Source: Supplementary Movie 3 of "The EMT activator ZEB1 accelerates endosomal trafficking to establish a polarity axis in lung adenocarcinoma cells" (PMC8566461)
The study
The authors compare epithelial and mesenchymal lung adenocarcinoma cell lines, and cells with or without added ZEB1, an activator of epithelial-to-mesenchymal transition, to test whether ZEB1 affects the transport of internalised cargo.

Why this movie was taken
To follow a retrograde cargo in living cells. Left panel: labelled 393P_vector (epithelial mouse line with empty vector). Right panel: labelled 393P_ZEB1 (same line expressing ZEB1). The written description instead calls the right panel 344SQ, a mesenchymal line; the labels in the frames are followed here. Red (pseudocolour): Golgi, marked by BacMam Golgi-RFP. Green (pseudocolour): fluorescent cholera toxin B (CTxB), given as a pulse. Blue is not explained for this movie; probably a nuclear stain. Confocal, one frame every 30 s; printed clock 00:00:00 to 00:59:30. The description says imaging was "after 1 h", so the delay between pulse and first frame is unclear. Scale bars 3 µm.

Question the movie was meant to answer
Where is CTxB relative to the Golgi over time, and does this differ between the two cells?

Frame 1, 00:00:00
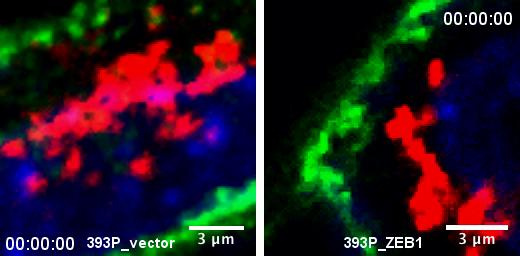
Cholera toxin B (CTxB) is a pentamer that binds the ganglioside GM1 on the outer leaflet of the plasma membrane. In many cells, internalised CTxB passes through early and recycling endosomes, and part of it is carried back along microtubules to the trans-Golgi network within tens of minutes; in monkey kidney cells a related toxoid was in small vesicles at 5 min and mainly beside the cis-Golgi by 60 min [PMC11054894]. The rest recycles or goes to lysosomes. The experiment asks whether ZEB1, which drives epithelial-to-mesenchymal transition, changes this retrograde route, with Golgi-RFP marking the destination.

In both cells most CTxB is still at or just beneath the surface, so the pulse seems to be caught early in its journey, whatever the "after 1 h" in the description means. The vector cell carries CTxB along two opposite edges, and a few puncta inside one of them are probably early endosomes. Its Golgi is a broad ribbon beside the nucleus with scattered fragments, and only faint CTxB lies among these elements. In the ZEB1 cell, CTxB forms a thick, patchy border with short inward extensions, perhaps membrane folds or endosomes clustered under the cortex. A nearly CTxB-free strip, about 0.7 µm wide at its narrowest and a few micrometres elsewhere, separates it from a more compact, elongated Golgi next to the nucleus. One cell of each kind cannot show that ZEB1 causes this difference in Golgi shape.

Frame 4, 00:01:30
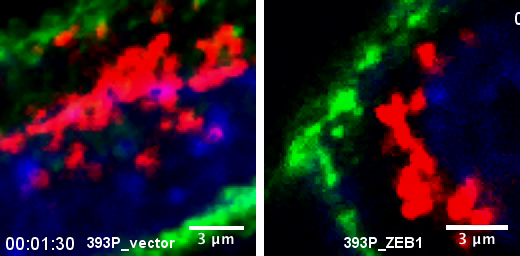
In the ZEB1 cell, CTxB-bearing membrane just under the surface is being reorganised within tens of seconds, while the cargo stays peripheral. By 30 s a short elongated element lies just inside the border, and from 1 min a compact punctum sits near the same place. Another CTxB structure along the lower border lengthens into a rod. These separate elements favour endosomes over surface folds for at least part of the inner signal, probably early endosomes forming tubules and sorting cargo, although 30 s sampling cannot prove they are the same objects. None reaches the Golgi: the CTxB-poor gap persists, and Golgi and border shift outward together, so the cell or stage has moved.

In the vector cell, small Golgi-RFP elements become more prominent within the CTxB-rich upper margin, some overlapping with CTxB. They may be mobile Golgi fragments or carriers entering the focal plane; overlap here does not show delivery to the main Golgi, whose faint associated CTxB has not clearly increased.

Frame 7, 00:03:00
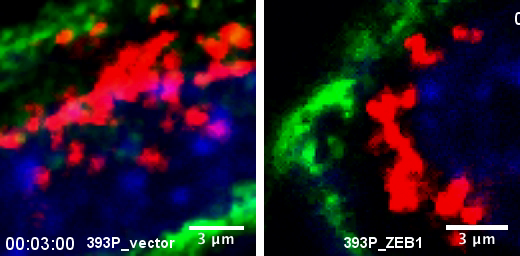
The ZEB1 cell keeps remodelling its peripheral CTxB compartment without passing cargo to the Golgi. The inner punctum persists at 2 min but is gone by 2 min 30 s, when CTxB in the upper border has drawn into a more continuous band. The punctum may have fused with the border or left the focal plane. The lower rod becomes beaded, then shortens, and by 3 min a fainter, rounder body lies just inside it. Such turnover fits endosomes tubulating, fusing and dividing, though membrane ruffling could contribute. The gap to the Golgi persists but tightens to about 0.5 µm at its narrowest. Border, Golgi and nucleus still shift outward together.

In the vector cell, one Golgi cluster beside the ribbon becomes more compact and shows CTxB overlap from 2 to 3 min. This could be early local delivery or a carrier above or below it; most of the ribbon shows no clear CTxB gain.

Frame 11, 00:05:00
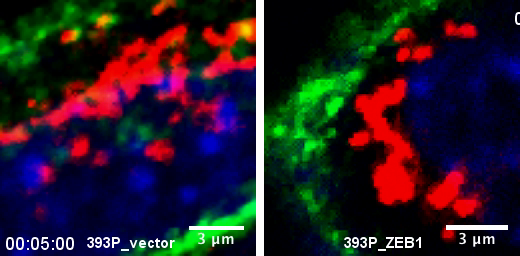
The ZEB1 cell breaks its dense peripheral CTxB band into separate elements, consistent with endosomes sorting and dividing beneath the surface. A spur on the band's inner face rounds up at 3 min 30 s and by 4 min 30 s is a distinct elongated body that stays beside the border. The round body noted earlier brightens, lengthens at 4 min, then thins and is hard to tell from neighbouring border elements by 5 min. None reaches the Golgi, so this remodelling still produces no visible delivery. The Golgi changes too: a faint side element becomes a prominent projection by 4 min and looks detached at 4 min 30 s, while a smaller fragment appears to split. This could be membrane fission, or thin connections leaving the focal plane.

In the vector cell, CTxB overlap persists and strengthens in the Golgi cluster beside the ribbon, which makes a passing carrier less likely but does not exclude one above or below. Faint CTxB on the ribbon's nuclear side becomes slightly clearer, perhaps perinuclear endosomes; the ribbon itself shows no definite gain.

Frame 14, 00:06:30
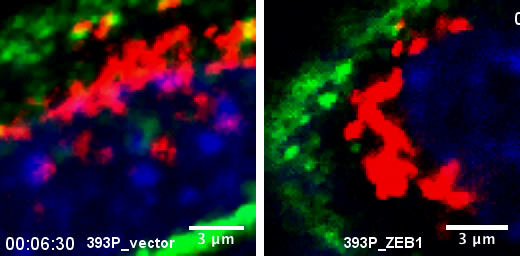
In the ZEB1 cell, CTxB now appears beside the Golgi for the first time. At 6 min 30 s a small, dim punctum sits in the CTxB-poor gap, just below the Golgi's side projection and well under 1 µm from it. It may be an endosomal carrier that left the border: microtubule motors can cover one or two micrometres well within 30 s. But no path was captured, so it could equally have entered the focal plane, and contact is not delivery. A small upper Golgi fragment near the border also gains CTxB overlap at this time point. Most cargo stays peripheral, and the elongated inner body still sits beside the border.

The side projection rejoins the ribbon by 5 min 30 s, so the earlier apparent detachment was more likely a thin or out-of-focus connection than lasting fission.

The vector cell keeps CTxB overlap in its Golgi cluster and upper-margin elements, and its perinuclear CTxB persists. CTxB over the main ribbon is still very weak, but has roughly doubled since the start, while that at the margin rose by only about a third. Slow arrival near the Golgi is therefore possible here too.

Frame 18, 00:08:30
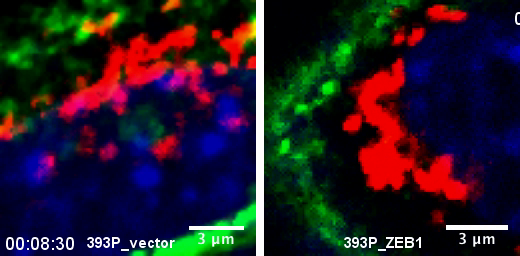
The ZEB1 cell still holds its CTxB in the peripheral compartment, and the punctum beside the Golgi at 6 min 30 s is gone by 7 min with no visible gain in the ribbon. A carrier crossing the focal plane, or one that passed under the strong Golgi signal, would both look like this, so it does not count as delivery. The overlap on the upper fragment lasts to 7 min, weaker, and then falls back, which fits brief contact or overlap in depth. The elongated inner body resolves into two neighbouring puncta at 7 and 7 min 30 s, then one at 8 min 30 s, which fits endosomes dividing, fusing or changing depth.

The Golgi's side projection separates at 7 min 30 s, touches again at 8 min and is separate at 8 min 30 s, supporting a thin connection at the limit of detection.

In the vector cell, the ribbon looks thinner and more open by 8 min 30 s, from remodelling, a small focus shift or fading of Golgi-RFP. The dim perinuclear CTxB broadens without clearly brightening, probably clustered endosomes spreading, and CTxB overlap persists in the upper-margin Golgi elements.

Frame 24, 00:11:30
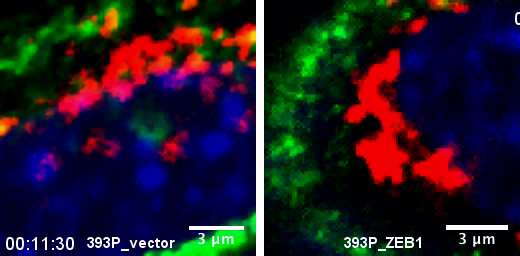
The ZEB1 cell is loosening its peripheral CTxB compartment inward. Distinct puncta at 8 min 30 s give way to a broader, patchier band, and its lower stretch fades. An inner group of CTxB elements moves away from the border from 9 min 30 s and comes close to the upper ribbon by 11 min, while faint puncta appear in the formerly CTxB-poor gap. This fits endosomes dispersing or moving inward, though some may have entered the focal plane.

At 11 min one small punctum overlaps the edge of the Golgi's side projection; at 11 min 30 s a dim one lies just outside it, as the projection rejoins the ribbon. This suggests brief contact or overlap in depth, not clear delivery. An upper Golgi fragment shows CTxB overlap again from 10 min 30 s to the end of this stretch.

In the vector cell, patches of CTxB overlap become clearer along the ribbon's nuclear side, and CTxB over the ribbon has now risen about threefold since the start. Some cargo is probably gathering close to this Golgi as well, although the ribbon also becomes more perforated as its RFP signal fades. The perinuclear CTxB thins, then regathers into a rounder body, probably clustered endosomes.

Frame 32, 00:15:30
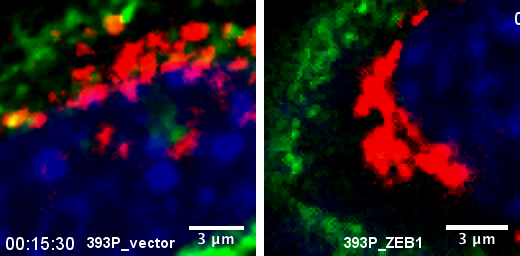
Both cells bring some CTxB close to Golgi membrane, but neither shows sustained delivery. In the ZEB1 cell, CTxB beside the Golgi's side projection is still there at 12 min and overlaps its tip again at 13 min, so contact recurs over about two minutes rather than occurring once. A separate body gathers in the gap at 12 min 30 s, is bright at 13 min, stretches into a rod of about 1 µm pointing toward the Golgi at 13 min 30 s and resolves into two dim puncta at 14 min; one lingers to 15 min. This fits an endosome forming a tubule and dividing, without visible Golgi gain. By 15 min 30 s the gap is clear and the band is thinner and dimmer, so the inward loosening was not sustained.

In the vector cell, the rounded CTxB body brightens into a cup at 12 min, dims, then gathers toward a Golgi fragment in the nuclear area from 13 min 30 s, and by 15 min 30 s its brightest end abuts that fragment. This fits endosomes docking near Golgi membrane, probably above or below the nucleus or in a fold; transfer is unproven. CTxB over the ribbon levels off at about four times its starting level from 13 min. The ribbon appears in more separate pieces, but its RFP signal has lost about 40% since the start, so thin links may simply have faded.

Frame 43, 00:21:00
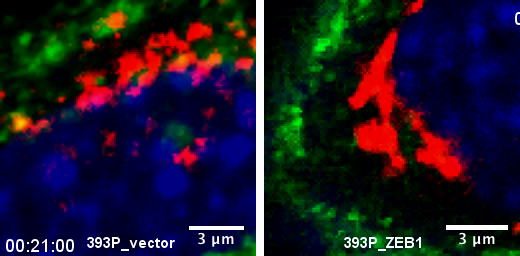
The ZEB1 cell's Golgi now gains its first lasting CTxB neighbour. Faint CTxB gathers in the opening between the lower lobe and its neighbour nearer the nucleus from about 18 min, and strengthens through 20 and 21 min. This starts as the link between these two lobes is lost at 18 min, so the opening may be a pocket that endosomes or trans-Golgi membrane occupy once the cisternae part, or only become visible in. At 19 min a CTxB punctum touches the lobe's outer edge, and weak CTxB overlap inside the lobe, highest then, stays above its earlier level to 21 min. Docked endosomes or overlap in depth could explain this, and the signal is still very weak beside the peripheral band, where most cargo remains.

In the vector cell, the ribbon forms a ring around a CTxB-containing space at 16 min 30 s, which then narrows, perhaps cisternae curving around endosomes. The perinuclear CTxB body brightens to about 17 min, then dims while staying beside its Golgi fragment. CTxB overlaps that fragment briefly at 19 min but does not build up in it, which weakens the case for transfer there.

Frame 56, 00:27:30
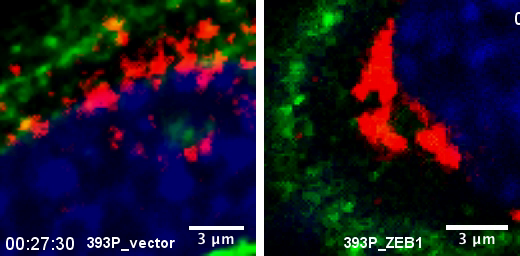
The ZEB1 cell now keeps a small CTxB pool next to its Golgi, though most cargo remains peripheral. Faint CTxB stays in the opening between the Golgi lobes, varying two- to threefold in strength, which suggests endosomes gathered beside Golgi membrane more than a single passing carrier. CTxB overlap in the lower lobe also strengthens, clearest at 22 min 30 s to 23 min and weaker afterwards. Its recurrence modestly strengthens the case for some arrival, but brief docking or overlap in depth remains possible. The peripheral band becomes patchier and more diffuse without a matching gain in the Golgi, so dispersal, recycling or bleaching could account for that loss.

The lobe's neck to the upper ribbon is lost from 24 min 30 s and restored by 27 min, again fitting a thin, dynamic connection.

In the vector cell, CTxB under the upper margin begins to gather into a strand, which now lies about 3 µm from the nucleus instead of about 4 µm in the first minutes, so this edge of the cell or the nucleus has moved. The ribbon between them appears as more distinct pieces as its RFP signal fades, while CTxB overlap persists on its nuclear side and in upper-margin elements. The perinuclear CTxB body stays beside its Golgi fragment, still without clear transfer.

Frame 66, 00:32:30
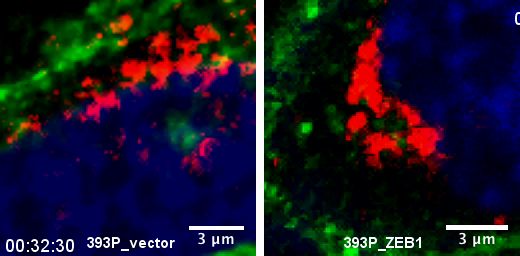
The ZEB1 cell's Golgi is rearranging around its small CTxB pool. The lower lobe narrows by 31 min, and by 31 min 30 s its outer part is a separate fragment, still detached and more rounded at 32 min 30 s. This fits fission of Golgi membrane, although earlier gaps here closed again and a link may lie out of focus. The remaining lobes come closer together around the CTxB, which by 32 min 30 s appears as several dim puncta, one in the cleft between them. CTxB overlap along the lower lobe's inner edge, clearest at 30 min, suggests endosomes docking against cisternae, but the main ribbon shows no sustained gain. The cytoplasm between border and Golgi darkens while the pool holds, so the pool stands out as a distinct site. The whole cell has shifted about 0.5 µm outward and its dense border now lies at or beyond the edge of the imaged field, so the thinner band there cannot be read as cargo lost from the surface. By the end a bright punctum lies about 2 µm from the Golgi; its origin was not captured.

In the vector cell, CTxB under the upper margin continues to gather into a broader, brighter band. The perinuclear body persists and brightens slightly while its neighbouring Golgi fragment opens into a curved shape, still without clear transfer.

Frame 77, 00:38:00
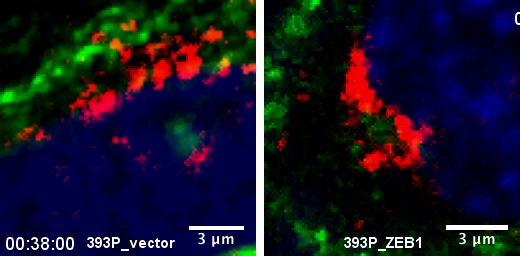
The ZEB1 cell now holds a more coherent CTxB pool within its Golgi. The separate dim puncta give way by 33 min 30 s to one patch filling the opening between the lobes; it is clearest from 35 to 36 min and still present, dimmer, at 38 min. This probably reflects endosomes gathering or fusing beside the trans-Golgi, and it is the best evidence so far for sustained arrival near the Golgi. Overlap appears mainly on lobe edges facing the pool, so transfer into cisternae remains unproven. A bright punctum, probably the one seen 2 µm away, abuts the detached Golgi fragment at 33 min 30 s and is gone a minute later without obvious gain there. That fragment then shrinks and nearly fades, from breakup, movement out of focus or fusion; no rejoining is visible.

In the vector cell, CTxB under the upper margin resolves into finer strands, perhaps tubular endosomes or membrane folds. The perinuclear body persists while its Golgi fragment fades, then becomes compact against it, still without clear transfer.

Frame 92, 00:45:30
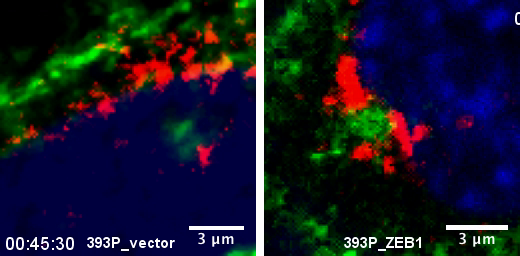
The ZEB1 cell is now accumulating CTxB at its Golgi. The pool between the lobes is dim at 39 min, doubles within the next 30 s, and by 45 min 30 s is about four times brighter than at 38 min and a patch some 2 µm across. Bright puncta lie about 2 µm outside the pool from 39 min 30 s and beside it at 43 min, and elongated elements lie near its outer side at 45 min 30 s. They could be carriers feeding it, though no fusion was captured. Golgi-RFP and CTxB at the field's outer edge do not brighten, so local accumulation is likelier than a focus change alone, while puncta in the surrounding cytoplasm increase, as expected if more cargo is moving inward. CTxB overlap with the lobes roughly triples, mainly at edges facing the pool. The pool is probably recycling endosomes, which CTxB crosses on its way to the Golgi [PMC3704519], or trans-Golgi network poorly marked by Golgi-RFP. One review has cholera toxin leaving the trans-Golgi without crossing the cisternae [PMC3153193], so a lack of cisternal signal would not exclude retrograde transport. The lower lobe separates from its nuclear-side neighbour by 40 min 30 s and stays apart.

In the vector cell, most CTxB remains along the upper margin. Overlap persists at one end of the ribbon, whose RFP signal keeps fading, while the perinuclear body brightens by about 40% without clear transfer.

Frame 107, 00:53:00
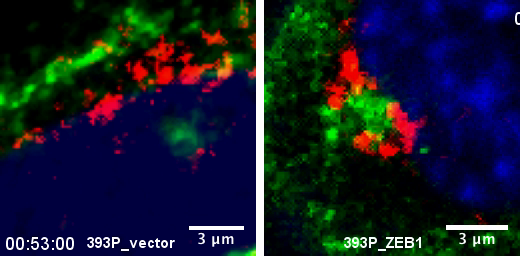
The ZEB1 cell keeps its CTxB pool at the Golgi, and Golgi fragments draw in around it. The pool is present at every time point; it brightens little now but spreads from about 2.1 to 2.6 µm across, becoming more lobed by 53 min, as expected of clustered endosomes or tubular trans-Golgi network rather than passing carriers. A bright CTxB body lies about 1 µm outside it from 48 min and, after a small inward shift by 50 min, stays put to within about 0.3 µm, perhaps a tethered endosome; no merging with the pool is visible. The upper ribbon's side element separates at 50 min 30 s, rejoins and is separate again at 53 min, while the lower fragments draw toward the nuclear-side lobe and touch it at 52 min. CTxB overlap with the Golgi rises further, and at 53 min is clearest on three lobe edges facing the pool. Golgi-RFP is not rising, so this is not bleed-through; it strengthens the case for close contact, but not for entry into cisternae.

In the vector cell, CTxB still lies mostly along the upper margin, with overlap persisting at one ribbon end. The perinuclear body dims by about a quarter to 49 min 30 s and then recovers, while its Golgi fragment disperses, fades or leaves focus, so that pairing still gives no evidence of transfer.

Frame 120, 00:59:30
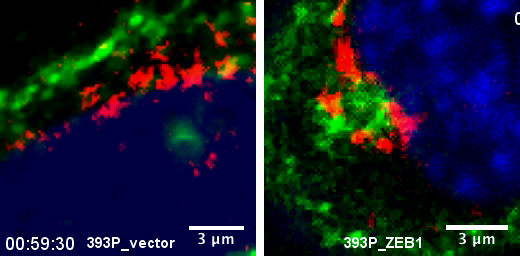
The ZEB1 cell's Golgi-associated CTxB pool now appears to take in membrane from outside. The bright outer bodies stay in place and distinct through 55 min; by 55 min 30 s to 56 min they are replaced by a single patch more than 0.5 µm nearer the pool and continuous with it, which fills the opening between the side element and lower fragments to the end. This fits the lingering endosomes finally joining or docking, though vertical overlap could mimic fusion. Another punctum, near the upper ribbon at 54 min, approaches the side element by 56 min, then is lost. The pool's centre dims by about a third while its margin holds, leaving CTxB mainly along a rim against the Golgi, about 3 µm across. Over the same minutes CTxB overlap climbs steadily in the side element and lower fragments, about doubling in the side element by 59 min 30 s. Redistribution onto trans-Golgi membrane is plausible; entry into cisternae remains unproven.

The vector cell still holds most CTxB along its upper margin, with overlap at one ribbon end and no clear transfer from the perinuclear body. The ZEB1 cell thus shows the clearer gain near the Golgi, but one cell each cannot attribute that to ZEB1.

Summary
CTxB bound to GM1 is internalised into endosomes, which can sort it for recycling, degradation or retrograde transport to the trans-Golgi. At 00:00 both cells held most CTxB at or beneath the surface. The ZEB1 cell remodelled this peripheral compartment for about 18 minutes, with puncta only briefly near the Golgi (06:30, 11:00 to 13:00). A small CTxB pool then appeared between Golgi lobes from about 18:00, became coherent by 33:30, brightened sharply from 39:30 and spread to 53:00. By 56:00 it was continuous with CTxB from just outside, and at 59:30 it lay mainly as a rim against Golgi membrane. CTxB overlap with Golgi membrane rose with it, while Golgi-RFP faded. The cell shifted outward, carrying much of its border out of the field from about 28:00, so cargo loss from the surface cannot be judged after that. The vector cell gained weak CTxB over its ribbon in the first 13 minutes, about fourfold, then levelled off, and kept most CTxB along its upper margin. Its perinuclear CTxB body brightened moderately without clear transfer. Endosome clustering and docking probably explain the ZEB1 pool, but few carrier paths were captured.

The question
The movie answers partly. In the ZEB1 cell, CTxB goes from peripheral and separated from the Golgi (00:00, 15:30) to a pool among its lobes (38:00), which is brighter and overlaps lobe edges at 59:30. In the vector cell, CTxB stays mostly along the margin, with an early, limited rise at the Golgi that soon levels off and no comparable accumulation beside the ribbon. The two cells therefore differ in location over time. Entry into cisternae is not shown, because single planes cannot separate contact from depth overlap, and it may not be needed: one review has cholera toxin leaving the trans-Golgi without crossing the cisternae [PMC3153193]. One cell each, an uncertain pulse delay, displays that cannot be compared in absolute terms and the 344SQ/393P_ZEB1 labelling conflict prevent attributing the difference to ZEB1.

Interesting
First, the ZEB1 cell's CTxB gathers between Golgi lobes more than within them, and a bright body waits nearly still about 1 µm away for several minutes before apparently joining. Recycling endosomes or trans-Golgi network, with tethering before fusion, could explain this; in kidney cells a related toxoid also collects beside, not on, the cis-Golgi [PMC11054894]. I am moderately sure of the location, less of the fusion. Rab11 and TGN46 labelling, fast 3D imaging, golgin depletion and sulfation-tagged CTxB would test it.

Second, the vector cell's Golgi ribbon seems to break into pieces over the hour, but its RFP signal falls smoothly to about a quarter, and Golgi-RFP fades in the ZEB1 cell too. Bleaching that hides thin links is therefore a leading explanation, with natural remodelling, light damage or focus drift as others. I am sure of the fading, unsure that the ribbon truly fragments. Low-light and unpulsed controls, fixed-cell Golgi staining and FRAP for continuity would help.

Third, a CTxB body persists in the vector cell's nuclear area, beside a Golgi fragment that disperses or fades. From about 20 minutes it keeps nearly the same place relative to the chromatin, and it ends brighter than it was at mid-movie. It may be late endosomes above or below the nucleus, or in a nuclear fold. I am sure it persists, unsure what it is. Z-stacks with lamin and LAMP1 would identify it.

